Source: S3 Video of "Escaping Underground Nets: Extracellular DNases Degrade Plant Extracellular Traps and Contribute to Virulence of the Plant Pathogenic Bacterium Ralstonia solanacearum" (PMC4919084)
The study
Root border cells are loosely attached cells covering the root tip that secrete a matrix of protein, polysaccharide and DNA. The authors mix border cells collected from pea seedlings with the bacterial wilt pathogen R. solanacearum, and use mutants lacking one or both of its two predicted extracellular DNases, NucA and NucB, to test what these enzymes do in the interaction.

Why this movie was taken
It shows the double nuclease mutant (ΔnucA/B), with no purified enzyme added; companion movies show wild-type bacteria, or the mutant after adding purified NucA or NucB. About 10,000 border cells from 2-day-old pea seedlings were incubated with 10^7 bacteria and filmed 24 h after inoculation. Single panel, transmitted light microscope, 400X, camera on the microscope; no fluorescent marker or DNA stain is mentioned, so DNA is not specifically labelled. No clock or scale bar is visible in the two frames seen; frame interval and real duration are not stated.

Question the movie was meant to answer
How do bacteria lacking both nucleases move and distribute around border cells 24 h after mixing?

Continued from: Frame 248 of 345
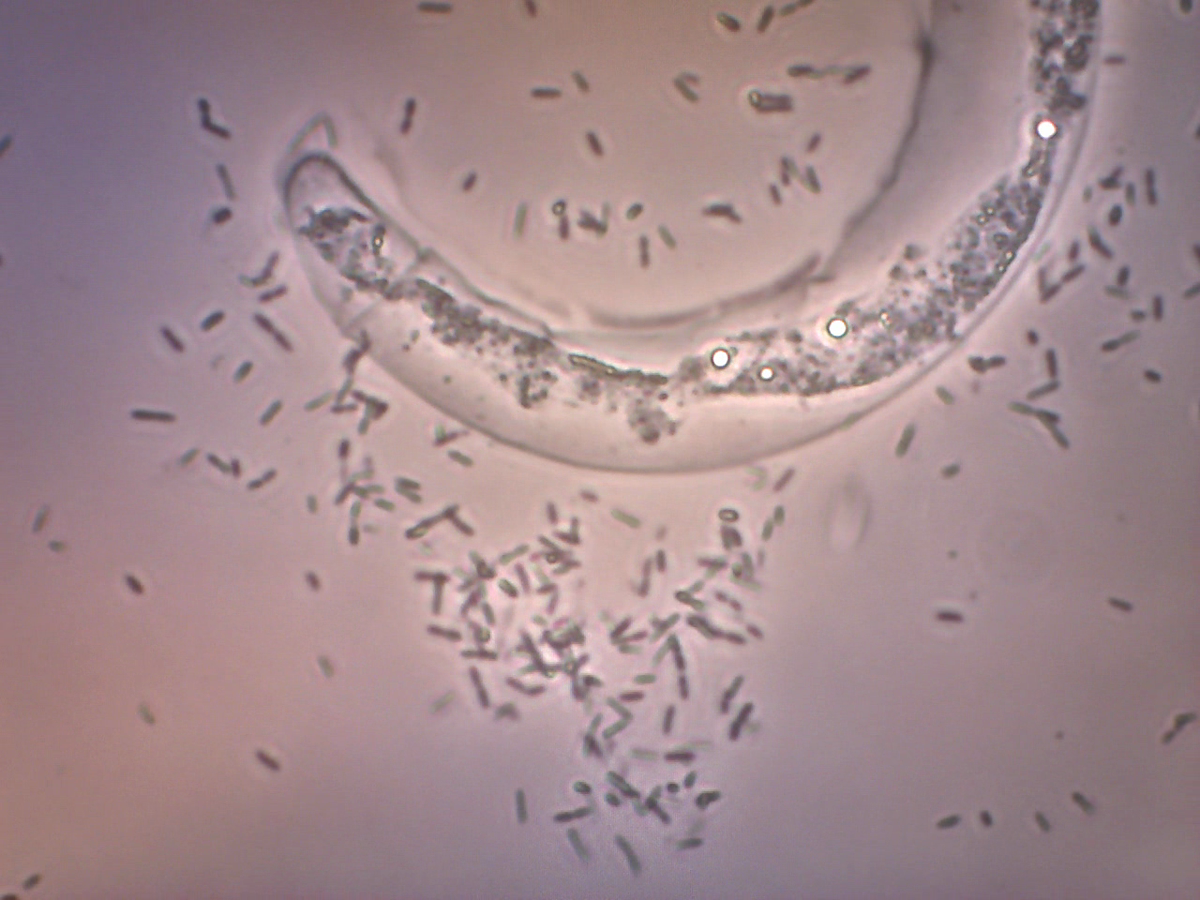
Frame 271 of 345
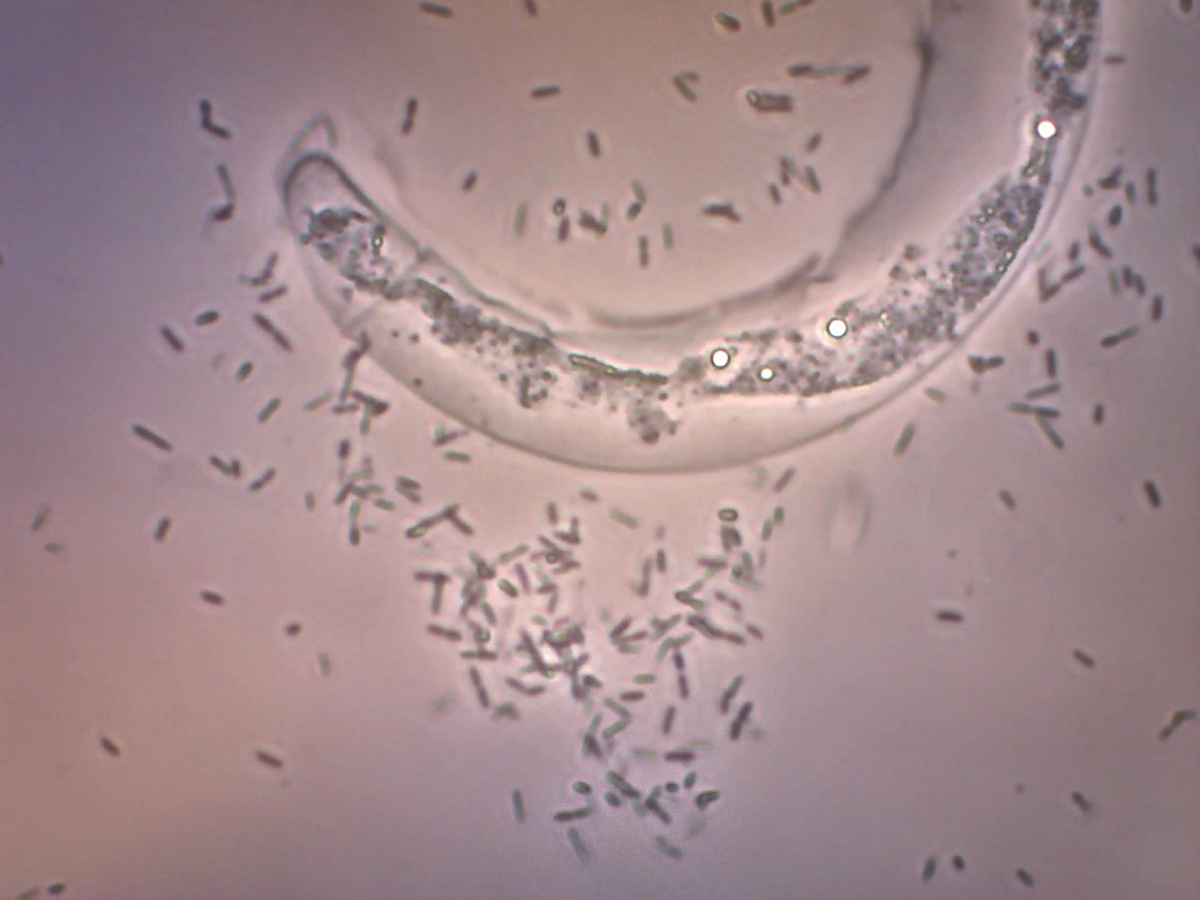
The border cell's crowd again fails to keep a visiting mutant, while another comes up to rods inside the curve. The rod that had drifted up to the fixed V-shaped pair leaves at once, settling that open question: it moves about two to three body lengths outward, fast at first and then slowly, turning end-on and upright, while the pair stays. Just beyond it, a long rod, perhaps two cells still joined after division, turns through roughly 30 degrees as it moves about half its length. It has been drifting along this flank for most of the movie, so it is a slowing drifter, not an anchored cell.

Inside the curve, the newly entered rod glides about four body lengths toward the border cell's wall and then stops with its end overlapping a resident rod. This may be a capture, if it stays.

Farther out, two tumbling rods approach each other, one heading toward the crowd and the other away, so local flow is not uniform, or one swims weakly. At the far tip, the longer mutant leaves the field, so drift to the tip doesn't ensure capture either. The crowd's core holds, by uncut DNA or another adhesive. In the border cell's clear space a few specks wander, while its granular mass stays still.

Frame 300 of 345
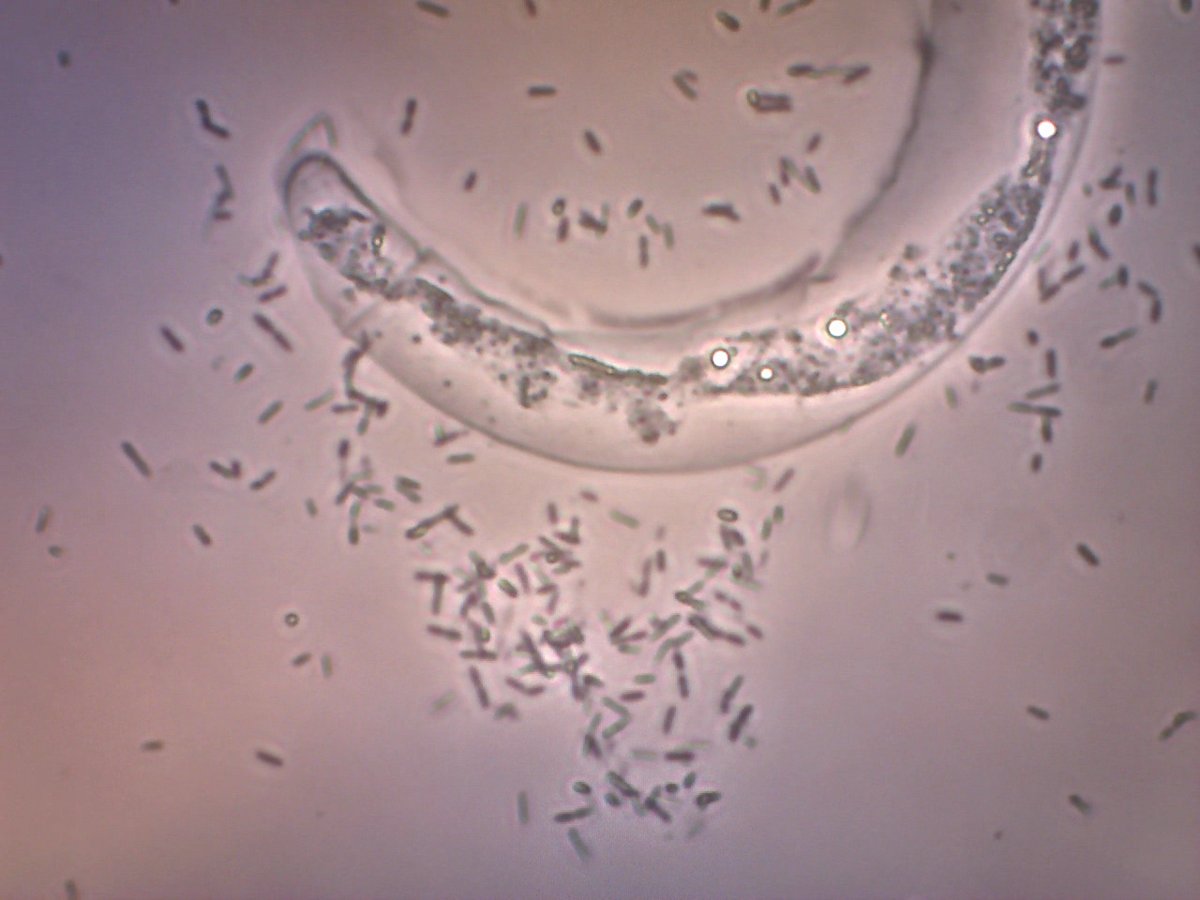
The border cell's outer-flank cluster again meets a free mutant without clearly stopping it. A lone rod drifts inward, brushes the free end of an angled rod, passes it and ends about half a body length beyond. The angled rod swings to nearly upright but remains joined to its neighbour. It seems to begin turning before the rods touch, so flow on a hinged cell is as likely as a tug from the visitor.

Inside the curve, the newcomer stays: it slips off the first resident rod and comes to rest end to end with a second, still turning a little. This is a lasting encounter, unlike the brief passes elsewhere, though slow fluid near the wall could also keep it there.

Just beyond the outer flank, three drifters move two or more body lengths the same way, past rods that don't move, which supports weak flow. Drifters on the opposite side mostly head toward the crowd, so flow still differs between sides, and the long rod there shifts about half its length. At the far tip, the remaining loose rod moves outward and leaves the field. The core holds, by uncut DNA or another adhesive; specks jiggle in the border cell's clear space while its granular mass stays still.

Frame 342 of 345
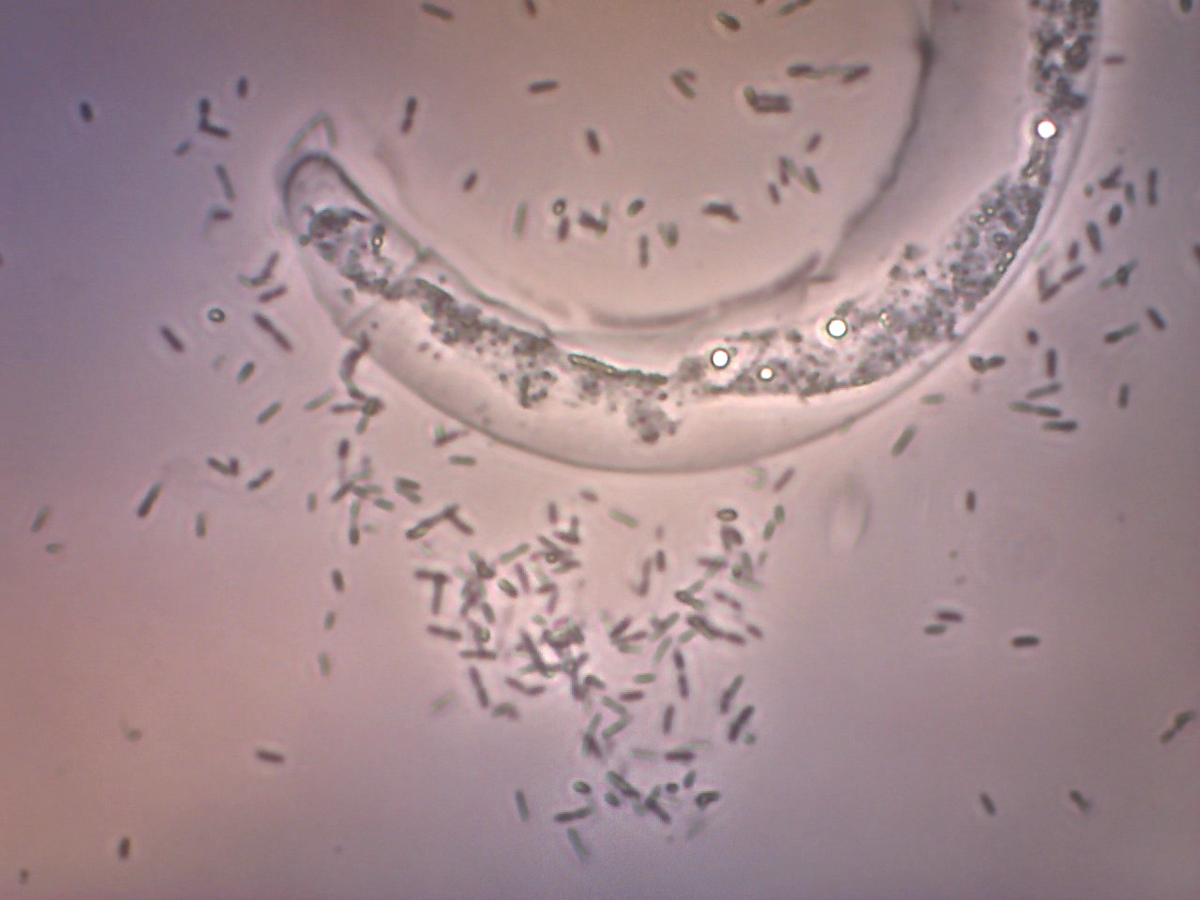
The held and free mutants remain two populations to nearly the last frame. Off the outer flank, four free rods drift about three to four body lengths on broadly parallel paths, supporting weak flow. One of them, which had earlier slipped from the crowd's inner corner, draws up to a rod fixed in the open medium, overlaps it and emerges beyond, leaving it in place. Either they didn't adhere or they passed at different depths.

Inside the curve, the newcomer now lies over a resident rod and stays there, so it is the best candidate for capture in this movie. Near the border cell's rounded tip the reverse happens: a rod that had been lodged among three held ones works past them and leaves.

In the outer-flank cluster, the angled rod swings from steep to nearly level, and a gap opens to its neighbour, so direct cell contact isn't what keeps it there; an unseen leash or adhesion to glass could. On the rounded-tip side, the long drifter turns through more than a right angle while shifting about one body length.

The crowd's core and the border cell's granular mass stay still. Overall, the mutants show stable retention with loose edges, consistent with trapping in DNA they can't cut. Unstained, this movie can't separate DNA from other adhesives.

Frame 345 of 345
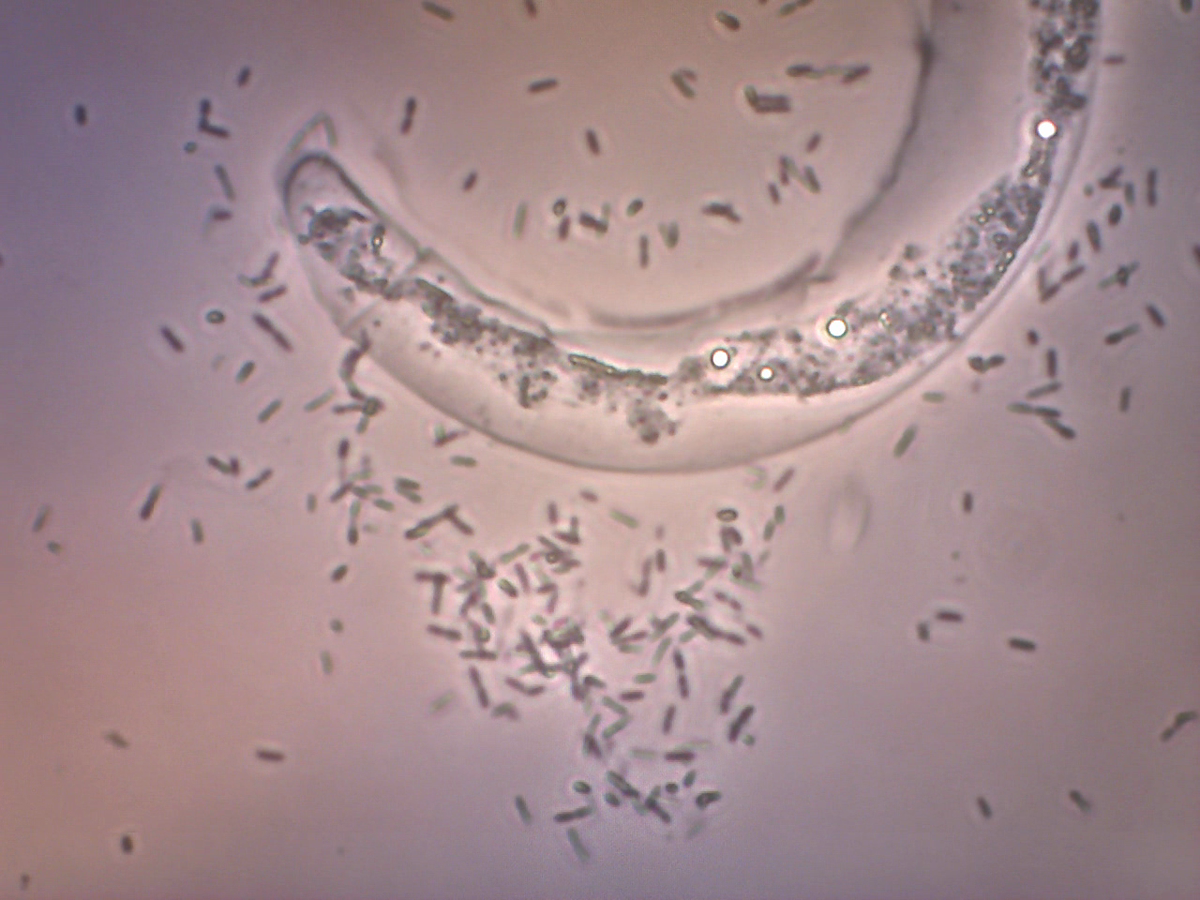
The mutants keep turning in place through the last few frames while the border cell's crowd holds. Off the rounded-tip side, three small rods happen to lie in a row: the one nearest the crowd tilts to the opposite slant and the next goes nearly end-on, each shifting less than a body length. These two have been drifting about freely, and the third is a blurred rod fixed here all along, so the row is probably chance rather than a shared strand, and Brownian rotation is enough to explain the turning.

On the outer flank, the angled rod tilts back until its inner end meets its neighbour again, so contact is intermittent, which a flexible leash or glass adhesion still explains. Farther out, the rod that has just passed the fixed one swings from nearly level to steep as it draws away.

The newcomer inside the curve still overlaps its resident neighbour. No new capture or escape is visible, and the border cell's granular mass remains still.

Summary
Pea border cells release a matrix of protein, polysaccharide and DNA that can hold bacteria near the root tip. Twenty-four hours after mixing, *R. solanacearum* lacking NucA and NucB formed two populations around one border cell (times are frame numbers, as real duration is unknown). The loose crowd off the convex side hardly changed: of 32 rods or clumps resolved there at frame 1, 31 matched at frame 345. The flanks were looser (18 of 23 and 16 of 21). Free rods glided and tumbled without darting, most simply carried by weak, uneven flow, although weak swimming by a few isn't excluded. The margins leaked and refilled. Rods present since frame 1 left the outer edge (151–190), the rounded-tip flank (162–190 and 220–248) and the crowd's inner corner (217–231). Two rods seen moving away from the far tip were visitors from open medium (36–102, 168–231). Most contacts were brief, but one rod worked its way into the cluster by the wall and apparently stayed (15–345), and another entered the curve and lodged beside resident rods (240–345). The border cell's granular mass showed no streaming, while small specks jiggled in its clear space. Uncut DNA could hold the core, but so could polysaccharide, pili or glass adhesion.

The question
The movie answers partly. It shows distribution and movement clearly: mutants are densest in a crowd beside the border cell, mostly stationary, with others along its flanks and inside its curve, and free rods drifting outside (frames 1, 162 and 345). Retention isn't absolute: several margin rods left without either nuclease. It doesn't show why. DNA is unstained, some isolated rods far out are also fixed, and the crowd was already present at frame 1. In the companions, wild-type bacteria right after mixing also sit in a loose crowd off a border cell's convex side, whereas 24 h wild type, and this mutant after NucA, show rods spread through the medium and no such crowd. That fits nuclease-dependent release, but each is a different border cell and none shows a crowd dispersing.

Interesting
1. Most of the crowd sits away from the border cell's wall (frames 1–345). An outer matrix layer might hold bacteria there, or settling and growth might have placed them. I'm confident of the gap, not its cause. Test: DNA and polysaccharide stains with z-stacks, then DNase or glycanase added during filming.

2. The border cell's granular contents are drawn back from the wall without visible streaming, while specks in the clear space wander like particles in fluid. It may be plasmolysed or dead, and a dying cell could itself release DNA. Death is uncertain and bacterial cause is untested. Test: viability stains over 24 h, with and without bacteria.

3. One rod far out in open medium roams for the whole movie within about a body length of one spot while others drift by, and an outer-flank pair repeatedly opens, closes and briefly separates (75–151, 300–345). Flexible leashes are likely, but a leash so far from the crowd need not be border cell DNA. I'm moderately sure of confinement, unsure of the mechanism. Test: film lineages on clean, passivated glass, using pilus and exopolysaccharide mutants with and without DNase.

